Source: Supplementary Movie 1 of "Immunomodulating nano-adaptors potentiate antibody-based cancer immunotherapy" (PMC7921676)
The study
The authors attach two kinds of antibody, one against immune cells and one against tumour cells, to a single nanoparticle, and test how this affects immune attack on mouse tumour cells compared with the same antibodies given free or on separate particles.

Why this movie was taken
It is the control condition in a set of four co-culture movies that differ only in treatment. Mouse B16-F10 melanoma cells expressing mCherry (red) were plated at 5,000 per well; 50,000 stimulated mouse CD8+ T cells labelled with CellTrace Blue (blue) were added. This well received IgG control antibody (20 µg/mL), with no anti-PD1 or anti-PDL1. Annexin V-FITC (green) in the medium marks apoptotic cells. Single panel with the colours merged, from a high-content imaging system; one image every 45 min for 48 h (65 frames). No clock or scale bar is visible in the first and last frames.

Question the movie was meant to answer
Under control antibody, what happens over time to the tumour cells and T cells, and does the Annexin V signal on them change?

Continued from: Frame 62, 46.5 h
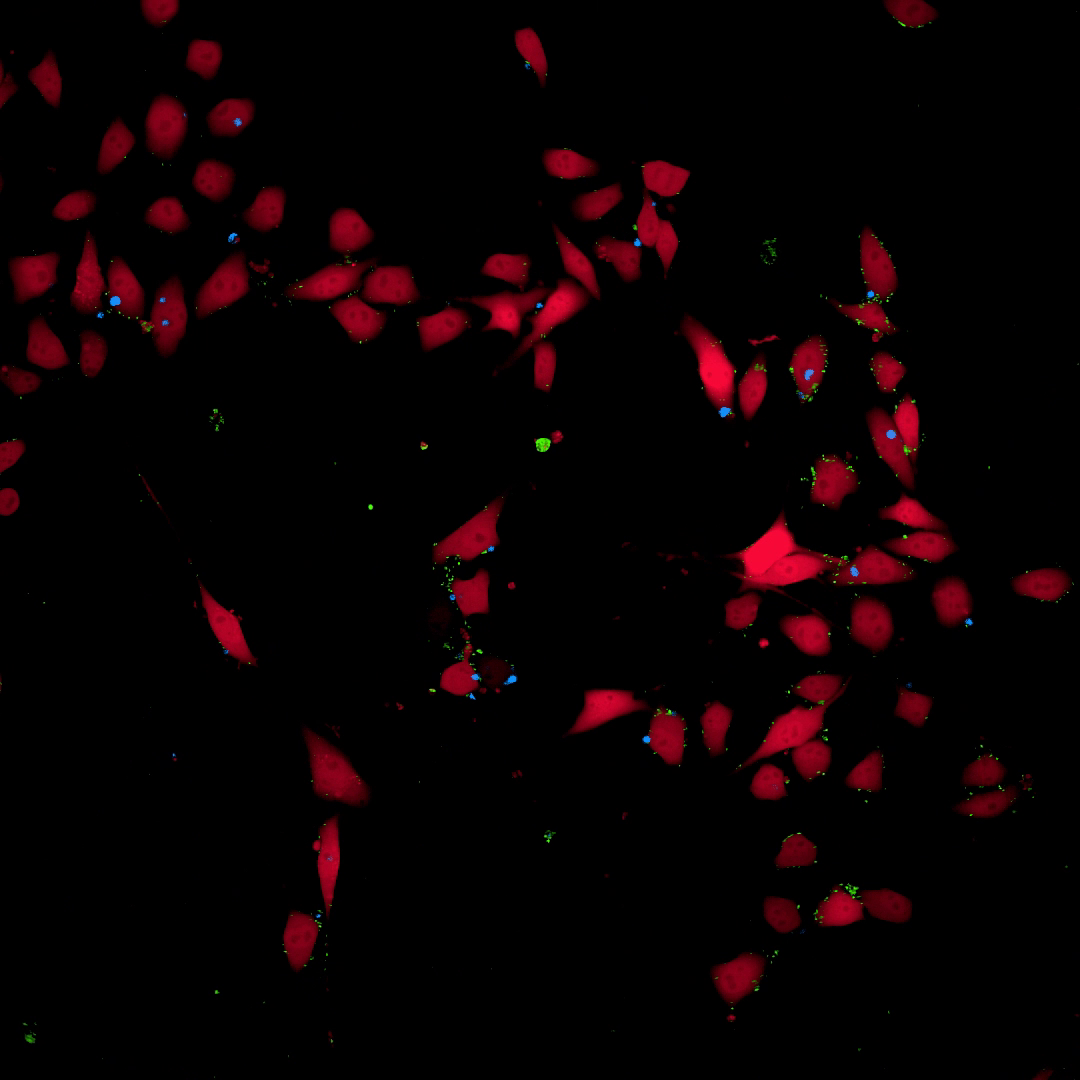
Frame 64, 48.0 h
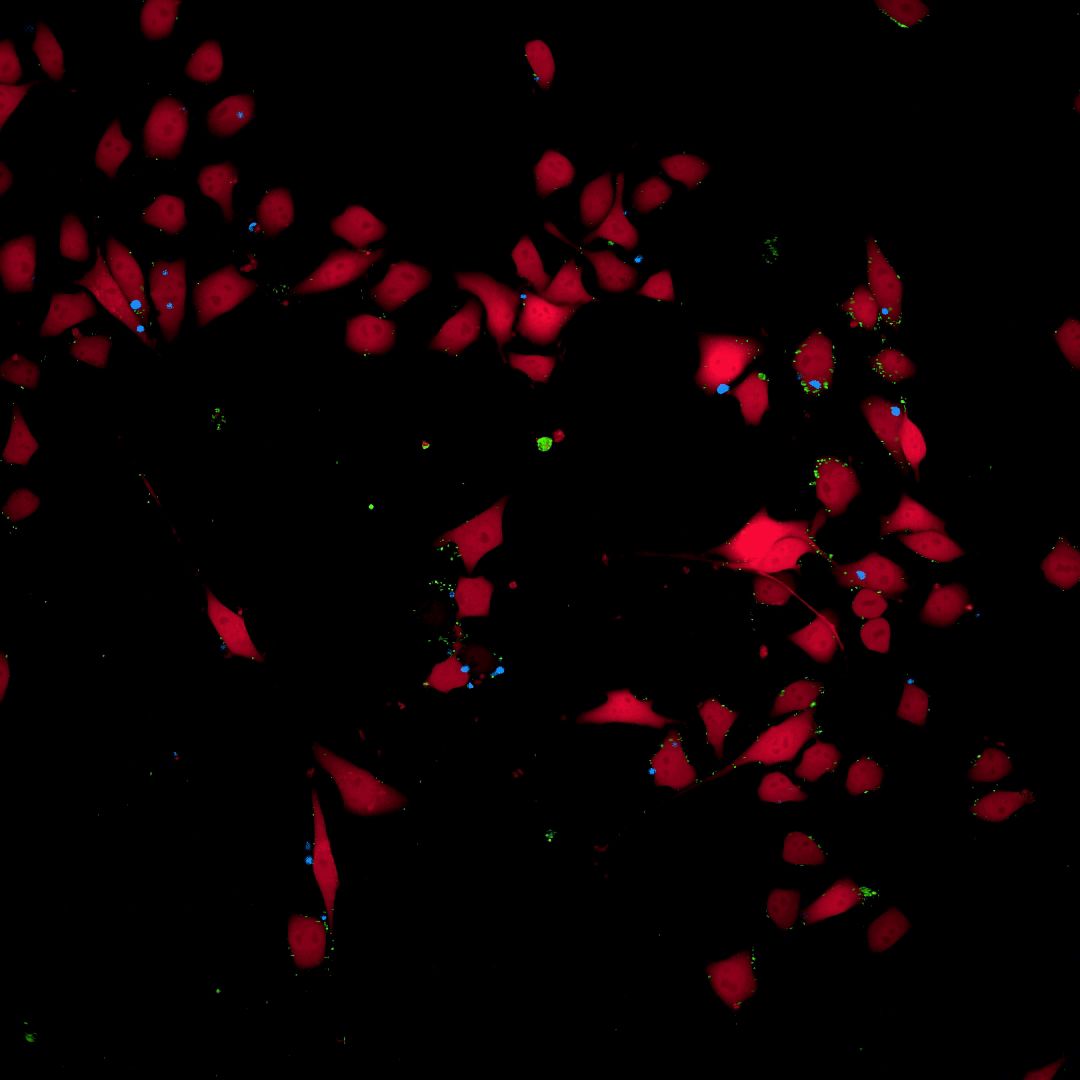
The melanoma ends the 48 h still dividing and crawling, at roughly 85 cells by my count against about thirty at the start, though immigration contributes. In the upper-centre cluster, one broad cell gives way by 47.2 h to two smaller neighbours, probably daughters. In the right-hand column, a tumour cell narrows and is replaced by two small, rounded cells at 48.0 h, another likely division.

The bright spindle sends out long processes on two sides by 47.2 h, and the leftward one thins again by 48.0 h, so its breakup at 46.5 h was not final withdrawal.

CD8+ T-cell partners again survive: one bright spindle contracts and broadens with its T cell still attached. At lower left, compact CellTrace bodies reappear beside the lower spindle, so the T cell I lost there was probably hidden or out of focus.

Annexin V stays as granules around intact tumour cells and on old remnants. Over the movie, I could follow only one probable tumour-cell death, and T cells did not visibly expand. This fits ineffective attack, but cannot separate PD-1 restraint from weak recognition or too few T cells.

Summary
Activated CD8+ T cells can kill melanoma cells if antigen recognition triggers perforin and granzyme release. Control IgG leaves any PD-1/PD-L1 brake in place. In this well the melanoma kept the upper hand: by rough count, about thirty tumour cells at 0 h became fifty-five by 12.2 h, sixty-five by 24.4 h, 70–75 by 35.0 h and 85 by 48.0 h. Division drove much of the gain, with clear bursts around 29–32 and 42–45 h, but crawling into view contributed. Tumour cells also spread wider, regrouped and shed mCherry strands and beads while alive.

T cells stayed on tumour cells for hours, often moving with them, yet their partners survived and sometimes divided. I could follow only one probable tumour-cell death, at 36.6–38.1 h, without visible T-cell contact; Annexin V granules appeared where its remains lay only at 41.1 h. CellTrace-labelled bodies fell from about 44 to 21, and their total labelled area by almost 90%, with no visible expansion. Some T cells probably died, but many apparent losses reversed, through focus or movement beneath tumour cells, and dye fading or dilution may add to the decline.

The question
Under control antibody, tumour cells survive and multiply while visible T cells decline. Annexin V does change: initial patches on remnants are joined by granules, about twenty away from the main remnants early on, about fifty by 20–27 h and roughly 150 by 41–48 h. Most lie on or beside tumour cells, and after about 30 h they rise only roughly in step with tumour area. They do not envelop intact, mCherry-filled cells, so I read most as debris or vesicles rather than tumour apoptosis. In the dual-antibody nanoparticle well of the same study, tumour cells round up, lose mCherry and end as Annexin V shells, so the marker can report tumour death; the free-antibody well looks much like this one. Annexin V on single T cells comes and goes, though in the right-hand cluster it accumulates and persists between CellTrace bodies.

The movie answers tumour fate clearly within this field, but T-cell fate and Annexin V only partly: counts are rough and focus is limited. Alone, it cannot show whether PD-1, weak recognition or too few T cells explains the poor killing.

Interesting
1. Annexin V granules accumulate around living tumour cells, including two with very little mCherry. In the central group, tumour cells crawl onto CellTrace remnants that had lain still for more than 30 h and carry them along, so sweeping up T-cell debris is at least part of the answer; phosphatidylserine-bearing vesicles are another possible source. A caspase-3/7 reporter, membrane dyes and a tumour-only well would test this, and show whether total Annexin V area overstates tumour death.

2. Typical CellTrace-labelled area falls by about 70% by 24.4 h, and many T cells travel with tumour cells. They could be losing activation size without cytokine, dividing, fragmenting or becoming internalised, and bleaching or dye dilution could shrink the visible area. The free-antibody well shows a similar fall, so it is not specific to control IgG. The shrinkage and passive carriage are clear, but not the cause. Adding IL-2, culturing T cells alone, and using a viability dye with confocal z-stacks would separate these.

3. Spindles leave beaded mCherry trails, and one at lower left stretched back along its own near 33.5 h. The beads could be retraction-fibre fragments or migrasomes, and the trail might guide movement. Shedding is clear; guidance is a guess. Tetraspanin labelling, electron microscopy and faster tracking on trail-free versus trail-bearing substrate would test it.

